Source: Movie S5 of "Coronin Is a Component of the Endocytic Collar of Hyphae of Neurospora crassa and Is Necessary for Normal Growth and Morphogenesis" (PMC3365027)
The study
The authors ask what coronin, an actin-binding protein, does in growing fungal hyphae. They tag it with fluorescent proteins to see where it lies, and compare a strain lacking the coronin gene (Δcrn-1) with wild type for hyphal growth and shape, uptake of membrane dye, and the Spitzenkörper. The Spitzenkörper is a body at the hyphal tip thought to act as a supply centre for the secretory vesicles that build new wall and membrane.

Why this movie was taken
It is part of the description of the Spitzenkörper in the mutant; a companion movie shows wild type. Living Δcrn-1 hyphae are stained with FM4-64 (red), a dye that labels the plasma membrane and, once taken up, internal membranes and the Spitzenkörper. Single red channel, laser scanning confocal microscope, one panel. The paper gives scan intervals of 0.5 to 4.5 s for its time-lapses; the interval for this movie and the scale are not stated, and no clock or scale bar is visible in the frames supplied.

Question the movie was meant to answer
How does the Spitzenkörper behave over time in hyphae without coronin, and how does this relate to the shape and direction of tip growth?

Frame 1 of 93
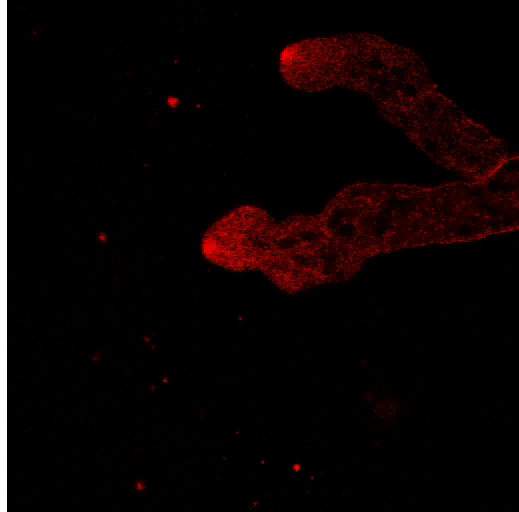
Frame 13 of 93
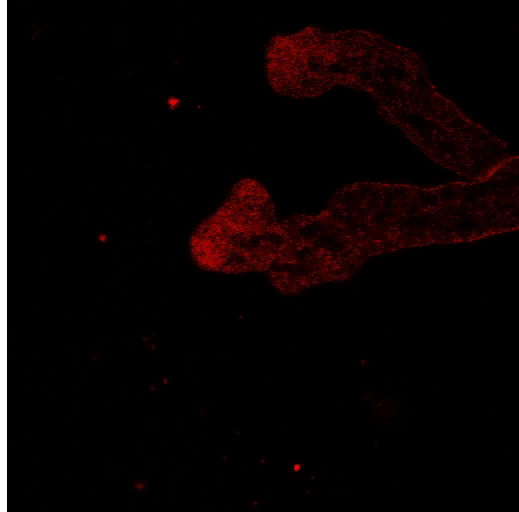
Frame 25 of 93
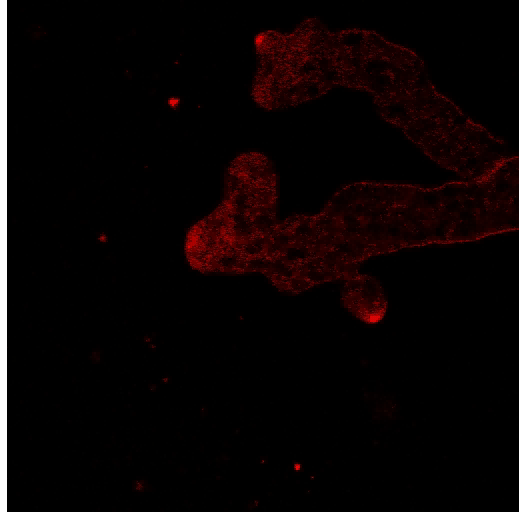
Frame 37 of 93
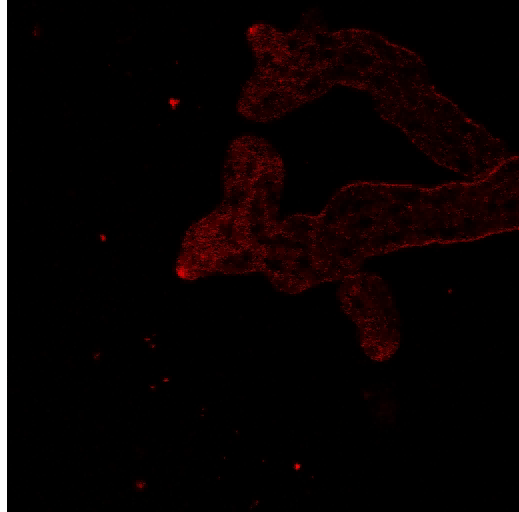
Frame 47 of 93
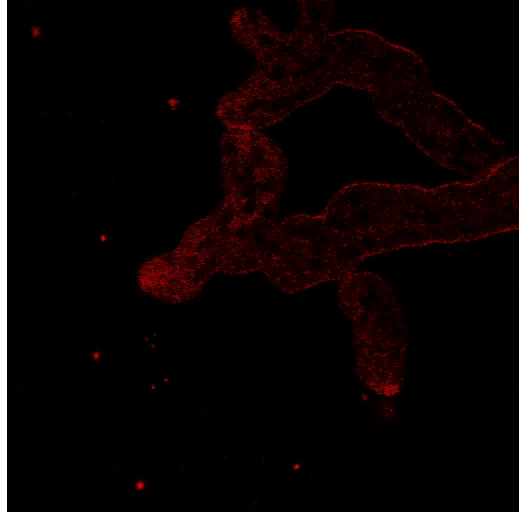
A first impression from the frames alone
Each tip cycles repeatedly between a focused and a diffuse state, possibly as a relaxation oscillation. Seen: the lower front is focused at the start, diffuse around frames 13-22, focused around 32-45, diffuse near 47-48, focused around 56-69, diffuse around 74-79 and focused again by the end. The fork arm and new branch also alternate, on different schedules. Older parts of the lower hypha carry successive bulges and constrictions, as repeated cycles would leave. Inference: this may be a self-sustained assembly-collapse cycle with a preferred duration, for example the focus depleting or outrunning its actin or vesicle supply, rather than random failure. Few cycles are visible, so periodicity is not established.

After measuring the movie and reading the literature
Coronin-less fungal tips irregularly lose and regain focus
In five of five tracked tips of a fungus lacking coronin, the vesicle cluster that steers growth faded and re-formed, as the authors reported, and pooled timing shows no detectable regular clock, though a very loose one cannot be excluded.

Hyphae lacking coronin grow in fits. The vesicle cluster at the tip, the Spitzenkörper, sharpens and the tip narrows and advances; then it disperses and the tip rounds up or forks. The first reader saw this correctly. In 5 of 5 tracked mutant tips, from three movies, the focus was lost and regained. On the lower front of this movie it peaks at frames 1, 41, 56 and 93 and bottoms at 17, 48 and 84, a threefold swing; the fork arm and new branch follow other schedules. The one wild-type tip measured varies 1.4-fold, although it is probably sampled more coarsely. Slow bead drift does not resemble these cycles by eye.

The step beyond this, a self-sustained cycle with a preferred duration, is not supported. The decisive tests, long films, z-stacks and actin or calcium markers, cannot be made from S5. What can be tested came out negative when pooled: 11 intervals vary with a coefficient of 0.35, no more regular than correlated noise (P = 0.10) or a memoryless switch (P = 0.27), and the autocorrelation fits noise too (P = 0.23). A simulated oscillator with 15% jitter would almost always have been detected. Against my reading, 4 of 20 single-tip tests reach P of 0.05 or less, in the new branch and in S4, and S3 comes close (0.06). They disagree on lag or weaken with the second measure, so a loose clock remains possible at about 10%.

The bulges do not read as one ring per cycle: growth between failures was about 61 and 98 px, and bulges alternate sides, but this is two cycles of one hypha. Two diffuse phases coincide with forking, so 'diffuse' mixes collapse with competition between growth sites. Speed follows focus clearly in 3 of 5 tips and weakly in 2.

The best account is the authors' own: an unstable apical actin core disperses the Spitzenkörper. They state the intermittent loss in the abstract, describe it for this movie, use it to explain the uneven outline, and show it in Figs 5, 7, 11 and S1. The actin link is shown in other hyphae and is untested in this one. Regular apical pulses are known in Botrytis hyphae that keep their Spitzenkörper, every 31-65 s; the S5 gaps, about 60-165 s by the inferred clock, are longer and uneven. What remains new is only a negative timing test. Interest is low.

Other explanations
1. Self-sustained relaxation oscillator with a preferred duration, about 12%. For, and against my reading: of 20 single-tip tests (5 tips, 2 measures, 2 statistics; not independent) 4 reach P of 0.05 or less: branch ratio autocorrelation 0.02 (lag 33) and spectrum 0.05; S4 ratio autocorrelation 0.02 (lag 14); S4 excess spectrum 0.04 (period 20). S3 excess autocorrelation is 0.06 (lag 25), with intervals 18, 26, 23. Observed intervals are also somewhat more even than the median of both noise models. Against: the hints disagree between measures (branch excess 0.09 and 0.24; S4 lag 14 or 20) and between tips; S5 lower and fork arm give P of 0.24-0.96; pooled tests fit noise.
'Focus outruns supply': undecided. In S5 lower the frame-48 loss came while speed was still high, as that idea predicts; later losses came with slowing.
2. Fork competition explains some diffuse phases: frames 1-22 and 71-90 of the lower front are forks, 47-48 is not.
3. z drift or bleaching as full cause, under 5%. One plane cannot exclude a focus leaving the plane.
4. Bulges as one growth ring per cycle: not supported but not formally tested (2 cycles, 1 hypha). Growth between troughs was about 61 and 98 px; bulges sit on alternate sides (lower edge x about 165, upper x about 110).

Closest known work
Nearest: PMC3365027, the source (opened): same movie, same observation, same bulge explanation. What is left as new: only a timing test, with a negative pooled result.
PMC12704382 (passages opened, Botrytis cinerea): Fourier-detected apical vesicle pulses in 7 hyphae that keep a Spitzenkörper, 31-65 s, mean 45.6 s. Differs: regular pulses without collapse and bulging; the S5 gaps are longer and uneven. It cites Takeshita 2017 and López-Franco 1994 on pulsed growth; neither opened (PMC45410 not in the collection).
PMC4860496 (passages opened): suggests Ca2+ and actin oscillation in Aspergillus from preliminary data.
PMC12387980 (passages opened): Neurospora endocytic cap becomes a collar as a Spitzenkörper appears; a developmental switch.
PMC10522335 (search result only): synchronised oscillatory growth before hyphal fusion.

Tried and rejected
First tip tracking rejected: it followed debris. First S4 track rejected: it stuck to the image border. Bulge spacing could not be tested formally. Bead brightness was not correlated numerically with tip focus. All 40 calls are used, so no further test could be run. My first report said about ten single-tip tests had been run and omitted the S4 and S3 hints; the correct number is 20 and they are now listed.

